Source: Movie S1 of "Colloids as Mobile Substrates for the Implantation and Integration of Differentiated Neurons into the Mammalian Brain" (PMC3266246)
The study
The authors grow embryonic day 18 rat hippocampal neurons on 45 µm glass beads, inject the neurons on their beads into the hippocampus of young adult rats, and examine what becomes of them.

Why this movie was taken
It is a live confocal calcium recording of a hippocampal slice (210 or 250 µm thick; the paper gives both) cut about one week after transplantation. The slice contains a transplanted neuron expressing GFP and LiGluR6, a glutamate receptor that, after labelling with MAG-1, is opened by 390 nm light and closed by 543 nm light. Host cells lack LiGluR6. All cells are loaded with Rhod-2, a calcium indicator. The single panel shows calcium variation after 3x3 binning and background subtraction, in a rainbow colour code; which end of the scale is high is not stated. GFP is not shown separately and the transplanted cell is not marked. Images were acquired at 8 per second; the movie has no clock or scale bar, and the times of the UV exposures are not marked.

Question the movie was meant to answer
When the transplanted neuron is stimulated with UV light, does calcium change in the slice, and if so, where and when?

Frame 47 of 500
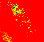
The slice pairs one light-controllable transplanted neuron with host hippocampal cells that lack the light-gated receptor. In LiGluR6, the tethered MAG-1 carries its own glutamate: 390 nm light bends the azobenzene so the glutamate docks and the cation channel opens, and 543 nm light withdraws it. Opening should depolarize the graft neuron, admitting calcium through the receptor itself and through voltage-gated channels. If that neuron fires and has formed working synapses, it would release transmitter, and host cells could then raise their own calcium. Rhod-2 reports both steps, so the test is whether calcium rises at one site and then, after a delay, elsewhere.

For nearly 6 s the slice shows no such response. A few foci in a large, patchy main domain, faint spots trailing off from it and a weaker second domain flicker in place without a trend; they are probably dye-loaded somata or processes, resting just above the subtracted floor. Then all three regions jump together within about one image, four- to eightfold on a colour scale that need not be linear in calcium. Activity spreading from the graft should start at one site, although synaptic spread could finish within an eighth of a second. A UV pulse adding light to the whole field would look the same. Neither domain can yet be assigned to graft or host, and the quiet stretch, rather than this image, is the reference.

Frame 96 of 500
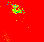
The slice has been quiet for most of these 6 s, so the main domain has not sustained a calcium response. All regions stay raised for about half a second in total, then fall to their earlier level between two successive images. They remain there for about 5.4 s, with the same foci flickering in place. A second increase then begins partway through frame 94, covers 95 and ends partway through this one. Now the main domain is still raised but ends along a straight level, while the trail and second domain below are back at their quiet strength.

Pumps and exchangers in separate neurons and glia would not clear calcium along one such border, nor between adjacent scan lines, roughly 3 ms apart. In CA1 nerve terminals, calcium after a single spike decays over about 120 ms, and longer with more dye [PMC6800293]. A line-scanned confocal probably caught a field-wide change in light or detection as it ended. The strongest spots keep their positions in both states, suggesting fixed structures with concentrated dye; Rhod-2 is known to accumulate in mitochondria [PMC12271852]. Nothing here shows activity spreading from the main domain to the second, and the graft neuron remains unidentified.

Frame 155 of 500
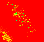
The slice meets a third field-wide signal increase after about 7 s of quiet, and this is not good evidence that excitation passed from one region to another. The main domain falls to its resting foci in the image after frame 96. All regions then stay there, with no residue large enough to see and no spontaneous event shared by neighbouring spots. The new increase starts partway through this image. A straight line cuts through the main domain: spots before it are still at quiet strength, while those beyond it brighten together, including the trail and the distant second domain.

If transmission explained it, I would expect individual cells or processes to switch on. Cell borders and neurites would rarely divide activity so neatly, so a line-scanned confocal probably caught a change in light or signal partway through a frame. Spots just beyond the line are unusually strong, perhaps because the background is subtracted locally and is underestimated beside a dark area.

The spots that reappear in place do suggest stable, dye-loaded somata or processes. Real calcium entry and clearance could still contribute beneath the step. The gap since the last increase, about 7.6 s, is longer than the 5.9 s before it, so the increases are not strictly periodic.

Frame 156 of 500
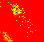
The upper part of the main domain probably did not take up calcium in this eighth of a second, even though its signal jumped. Calcium entry through LiGluR6 or voltage-gated channels could raise Rhod-2 fluorescence that fast, and departure from background still only presumably means higher calcium. But nearly every spot above a straight level strengthens together, including isolated ones at the slice's far edge, while most spots just below it hold or weaken and the second domain thins. Cells and neurites would not share such a border, and dye-loaded cells usually need a hundred milliseconds or more to clear cytosolic calcium.

The increase that began partway through the previous scan now covers the whole field, so the fixed spots still look like dye-loaded structures seen at a higher signal level. The weakening below the level brings spots there back to the strength they had in earlier full increases, rather than showing inhibition or clearance. A UV flash is one possible cause, but its timing is unmarked. A real response should persist in whole cells and decay over several frames.

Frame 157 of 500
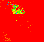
The graft and host cells below the main domain probably did not clear calcium in this eighth of a second. Trail spots and the second domain fade together, and the main domain ends at a straight edge. Pumps and exchangers in separate cells would not switch off along such a border. Above it, the main domain keeps its raised signal for a second frame and a few fixed spots strengthen, though others weaken. That persistence alone would fit calcium entry, but the shared edge makes a local response hard to claim.

Scanning evidently runs from the upper edge downward, so frames 155 to 157 hold one signal increase: it starts partway through 155, spans 156 and ends partway through 157, about a quarter of a second. A UV pulse could cause it, as could a change in excitation or detection. Calcium evoked through LiGluR6 should outlast the pulse, most clearly in the graft neuron. Below the edge, the trail and second domain are already within the range they showed between increases, so no large response remains there.

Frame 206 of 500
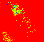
The second domain lights up one image before the main domain here, but host cells there were probably not activated first. The slice goes quiet right after frame 157 and stays so for almost 6 s, with resting foci flickering in place. Partway through frame 205 the second domain and the lowest trail spots then brighten together below a straight level, while the main domain and upper trail remain at rest. In this image all regions are raised. That order follows the downward scan, so a field-wide increase beginning after the main domain had been scanned explains it better than excitation passing from the second domain to the main one.

The second domain is about twice as strong in 205 as it is now. A brief calcium transient could decay that way, but its spots are the first scanned after the increase, and local background subtraction could exaggerate signal beside a dark area.

Host neurons or glia could still have raised calcium through synaptic input or spontaneous activity beneath the step. Within the main domain, some strong spots are weaker than at 157 while outlying ones are stronger, so calcium does not rise there as a whole. Graft excitation remains unproven.

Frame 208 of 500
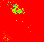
The trail and second domain probably did not clear calcium here. They hold their raised signal for about an eighth of a second, then nearly vanish in the next image, while the main domain is cut off along a straight level. Calcium extrusion in separate neurons or glia would be slower and less synchronized. Above the cut, signal persists with mixed gains and losses, so no wave of excitation is evident.

This repeats the ending at frame 157, about 6 s earlier, and closes an increase that lasted about a third of a second, longer than that one. Its recurrence makes a delivered light pulse more plausible, perhaps UV exciting dye or tissue fluorescence directly. If so, it may mark when LiGluR6 opens without reporting the resulting calcium.

One isolated spot below the cut stays visible, but it is no stronger than this spot sometimes becomes between increases. It therefore gives no evidence of lingering calcium and is probably a dye-rich structure above the floor. The trail and second domain are likewise at their quiet levels. Synaptic transmission remains unproven.

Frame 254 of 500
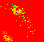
Calcium-reporting signal has returned in the trail, second domain and most of the main domain, but they are probably meeting another field-wide signal increase rather than input from the graft neuron. From the image after 208 up to 253, nearly 6 s, every region stays at rest with no event that neighbouring spots share. In this image almost the whole slice steps up at once. Only the outermost main-domain spots, scanned first, are still at quiet strength, so the increase probably began early in this scan. Graft and host cells excited through synapses would not be separated along a scan level.

The raised state has now recurred several times, with onsets roughly 6 to 7.6 s apart. That fits a repeated but loosely timed pulse, possibly UV. Spontaneous host bursts could also recur, but would not explain straight borders.

Within the raised part of the main domain, the two strongest foci are stronger than at 208 and other spots weaker, so calcium is not obviously accumulating there across repeats. The isolated spot is no stronger than in quiet frames, although its surroundings are raised; its brightness was always variable, so noise is the simplest explanation. With all raised spots rising inside one image, no graft-to-host delay can be read.

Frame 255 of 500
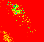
The strongest calcium-reporting change sits at the main domain's outer end, farthest from the trail, but fresh calcium entry is probably not its cause. Within an eighth of a second nearly all the spots along that end strengthen together and a new strong focus appears in the domain's rim. Deeper in the domain the changes are mixed: one of the two strong foci rises and the other slips. Several trail spots fade or vanish while a few rise, and the second domain changes pattern with only slight gain.

This resembles frames 155 to 156 and confirms that the field-wide increase began early in scanning 254: the outer end was scanned just before it and is the only region left to catch up. The increase now covers the whole frame, and the mixed changes elsewhere are no larger than the noise between two fully raised images.

If this is the UV pulse, LiGluR6 may be opening now. No single cell or process stands out as the graft neuron responding, and no later host response can yet be judged.

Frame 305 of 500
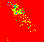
Host neurons or glia along the trail have probably not answered the graft neuron, although their spots are stronger here than at frame 255. The slice drops to rest in the image after 255 and stays there for almost 6 s. A new increase begins partway through 303, lighting the second domain and lower trail while the main domain is still at rest, covers all of 304 and ends partway through this image. Again the second domain is about twice as strong at the onset as one image later, and again this order follows the downward scan rather than a path through the tissue.

Trail spots strengthen by about two thirds between 304 and 305, with faint neighbours joining. Rising calcium could do that, but these are the last spots scanned before the increase ends. The second domain, scanned just after, collapses to two faint spots, below even its quiet level. Inhibition in host cells would not match the scan level so closely. Background subtracted from a local neighbourhood would exaggerate spots on the bright side of an edge and suppress those on the dark side, which fits both.

In the main domain, one strong focus falls while others hold or rise, so neither sustained accumulation nor a distinct graft-cell transient emerges.

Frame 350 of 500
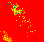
The second domain regains calcium-reporting signal about 5.6 s later, and again it leads the main domain by one image, but this probably marks another field-wide signal increase rather than host cells firing first. The slice is at rest from just after 305 until 348. In 349 the second domain brightens below a straight level, with the trail and main domain still quiet; now all regions are raised. The second domain has led whenever an increase began late in a scan and has not led otherwise, so its lead follows scan timing rather than circuit order.

Trail spots return to the strength usual for a fully raised image, so the extra gain at the end of the last increase left no lasting calcium there. In the main domain, one focus near the outer end is stronger than at 305, the other strongest foci hold, and the fringe facing the trail thins. This mixture shows neither accumulating calcium nor a recognizable graft-cell transient.

This onset comes about 5.8 s after the last one. The spacing so far has ranged from 5.8 to 7.6 s, so if these are UV pulses they were probably loosely timed, perhaps triggered by hand.

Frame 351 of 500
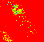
The slice does not show a clear new calcium response in this eighth of a second. The second domain keeps its extent and overall level while spots within it shuffle, and trail spots change in both directions. No straight cut-off appears, so the field-wide increase probably still covers the tissue, and any calcium held in these cells cannot be separated from it.

If this is the UV pulse, LiGluR6 would still be open, and the graft neuron's calcium should be building across a connected soma or process. Instead, in the main domain one strong focus rises, its close neighbour falls and a third holds, while some outer-end spots slip. Such opposite changes look like noise in dye-loaded structures, and the outer-end gain I noted at 350 was probably no more than that. Synaptic delays of milliseconds are too short to order graft and host at this frame rate, so transmission remains untested here.

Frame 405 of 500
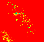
The upper part of the main domain is at rest here rather than having lost calcium through clearance. The increase seen at 351 ends within the first scan lines of the next image, and all regions then stay quiet for more than 6 s. In this image the main domain's connected body is at the floor above a nearly straight level, while the trail just below is raised and the second domain keeps the extent it had at 351. This repeats frame 155, so the scan caught the start of another field-wide signal increase, about 6.9 s after the last one began.

The long quiet stretch is useful because it shows these cells without the increase. Only scattered foci remain above the floor, mostly where strong spots sat at 351 but much weaker. They are probably dye-rich somata or processes. No large calcium residue follows the pulse, although background subtraction could hide a small one, and the main domain's body appears only during increases. In frame 404 the second domain and isolated spot are slightly stronger than usual, barely outside their noise.

Trail spots change in both directions relative to 351, with some faint neighbours joining. If UV starts here, any graft response would have to be sought in the frames that follow.

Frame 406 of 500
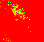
Host neurons or glia in the lower trail and second domain probably did not clear calcium in this eighth of a second. Both regions fade together below one level, while the main domain's connected body reappears above it, so the increase that began partway through 405 ended partway through 406. It outlasted one scan only slightly, about 0.14 s, the shortest so far; others lasted from about a quarter to half a second.

A narrow band is raised in both frames. There the strongest focus and its neighbours change in mixed directions, and the isolated spot below the main domain persists, so no graft transient stands out. Below the cut, remnants mostly match spots that were strong at 405, suggesting dye-rich structures. The second domain is at its usual quiet level, so any calcium lingering there is too small to see.

MAG-1-gated receptors are known to stay open for many minutes in the dark after UV, until green light closes them [PMC4735401], so graft calcium could outlast this pulse. Rhod-2 excitation, if near 543 nm, might shorten that response. Transmission remains unproven.

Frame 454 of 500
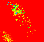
The lower trail and second domain regain calcium-reporting signal about 6 s later, but host cells there probably did not receive input from the graft neuron. The slice is at rest from just after 406 until 452. In 453 only the second domain brightens, below a straight level, with the main domain and trail still quiet; by this image every region is raised. As before, the second domain's lead is what a field-wide increase beginning late in a downward scan would produce. A synaptic response would have no reason to start at a scan level. The remnants' recovery at the same sites supports my view that they are dye-rich structures.

The increase now covers the whole frame, and the trail has the strength usual for such images. The main domain was raised in both 406 and 454, so it can be compared fairly: several foci fall, a few rise and the strongest holds, although it may be at the top of the scale. Calcium shows no general build-up across repeats, and the quiet level of the main domain has also changed by only a few per cent over the recording. The isolated spot changes little and gives no sign of a new local response. Graft excitation and transmission remain unproven.

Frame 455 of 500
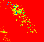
The trail strengthens sharply, but host neurons or glia there have probably not answered the graft neuron. Over an eighth of a second its signal nearly doubles: most spots strengthen in place and new neighbours join. A fast calcium rise could do this, yet the second domain's upper margin and faint spots beside it strengthen over the same scan levels, far across the tissue. Just below, the second domain's body fades to scattered foci and the lowest trail spot disappears. Cells clearing calcium would not share that border, so the field-wide increase ended there, after about a quarter of a second.

The trail did the same at 305, the other time an increase ended just below it, and images without that edge show it at ordinary strength. The gain therefore goes with the scan edge, perhaps through local background subtraction, rather than with this particular exposure. The trail was already fully raised at 454, so this is not a delayed start.

The main domain again gives mixed changes, its strongest focus falling while several others rise, so no graft transient stands out. Real host calcium should persist in the trail after the increase ends, and that cannot be judged from this image.

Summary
UV light should bend MAG-1 so that its glutamate opens LiGluR6. The graft neuron would then depolarize, take up calcium and, if synapses had formed, excite host cells. Rhod-2 shows fixed, probably dye-loaded structures in a main domain, a trail and a separate second domain.

For most of the movie these structures flicker at a low, steady level. Nine brief increases interrupt it, at 5.8-6.3, 11.7-12.0, 19.3-19.6, 25.6-25.9, 31.7-31.9, 37.8-38.1, 43.6-43.9, 50.5-50.7 and 56.6-56.9 s. They last 0.14 to 0.5 s and start 5.8 to 7.6 s apart. Each raises all regions and ends everywhere within about one scan line, leaving straight borders wherever it falls inside an image. Signal then returns to the quiet level in the next image and stays there, including the last 5.5 s. These steps are probably light or detection changes, most simply the UV pulses themselves. Neither quiet nor raised levels build up clearly across repeats.

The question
Calcium-reporting signal changes in every region, nine times, but the steps are too abrupt and too well aligned with the scan to be mainly calcium. The second domain appears one image before the main domain at 205, 303, 349 and 453, only because those increases began late in a downward scan. Its doubled strength at some onsets, and the trail's surge just before the ends at 305 and 455, also follow scan edges and may come from local background subtraction.

I could not identify the graft neuron or a graft-then-host delay. No large response outlasts a pulse; a small one may, as below. GFP and UV times are missing, the floor hides weak signals, and millisecond synaptic delays escape 8 images per second. The movie neither demonstrates nor excludes UV-evoked calcium entry or synaptic transmission.

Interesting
1. The main domain averages about 3% above its preceding level for about 2 s after a pulse, positive after eight of nine. The excess lies in the part nearest the trail, about 5% there, and is absent from the outer end, the trail and the second domain. It could be graft or neighbouring cells holding calcium. Confidence is low, because it is near the noise and I compared several regions. Give UV to slices lacking MAG-1, overlay GFP and add glutamate receptor blockers.

2. The isolated spot beside the trail is strong in the first two increases, about half as strong from 19 to 44 s, and strong again in the last two; its quiet level follows the same course. No sideways drift of the field was found. It could be slow calcium change in one cell or a small focus shift. Confidence is low. Record it with a calcium-independent dye.

3. The same foci appear in quiet and raised states, and the two patterns match closely. They are almost certainly fixed structures, but whether somata, processes or mitochondria is unknown. Neuronal, glial and mitochondrial markers would identify them.

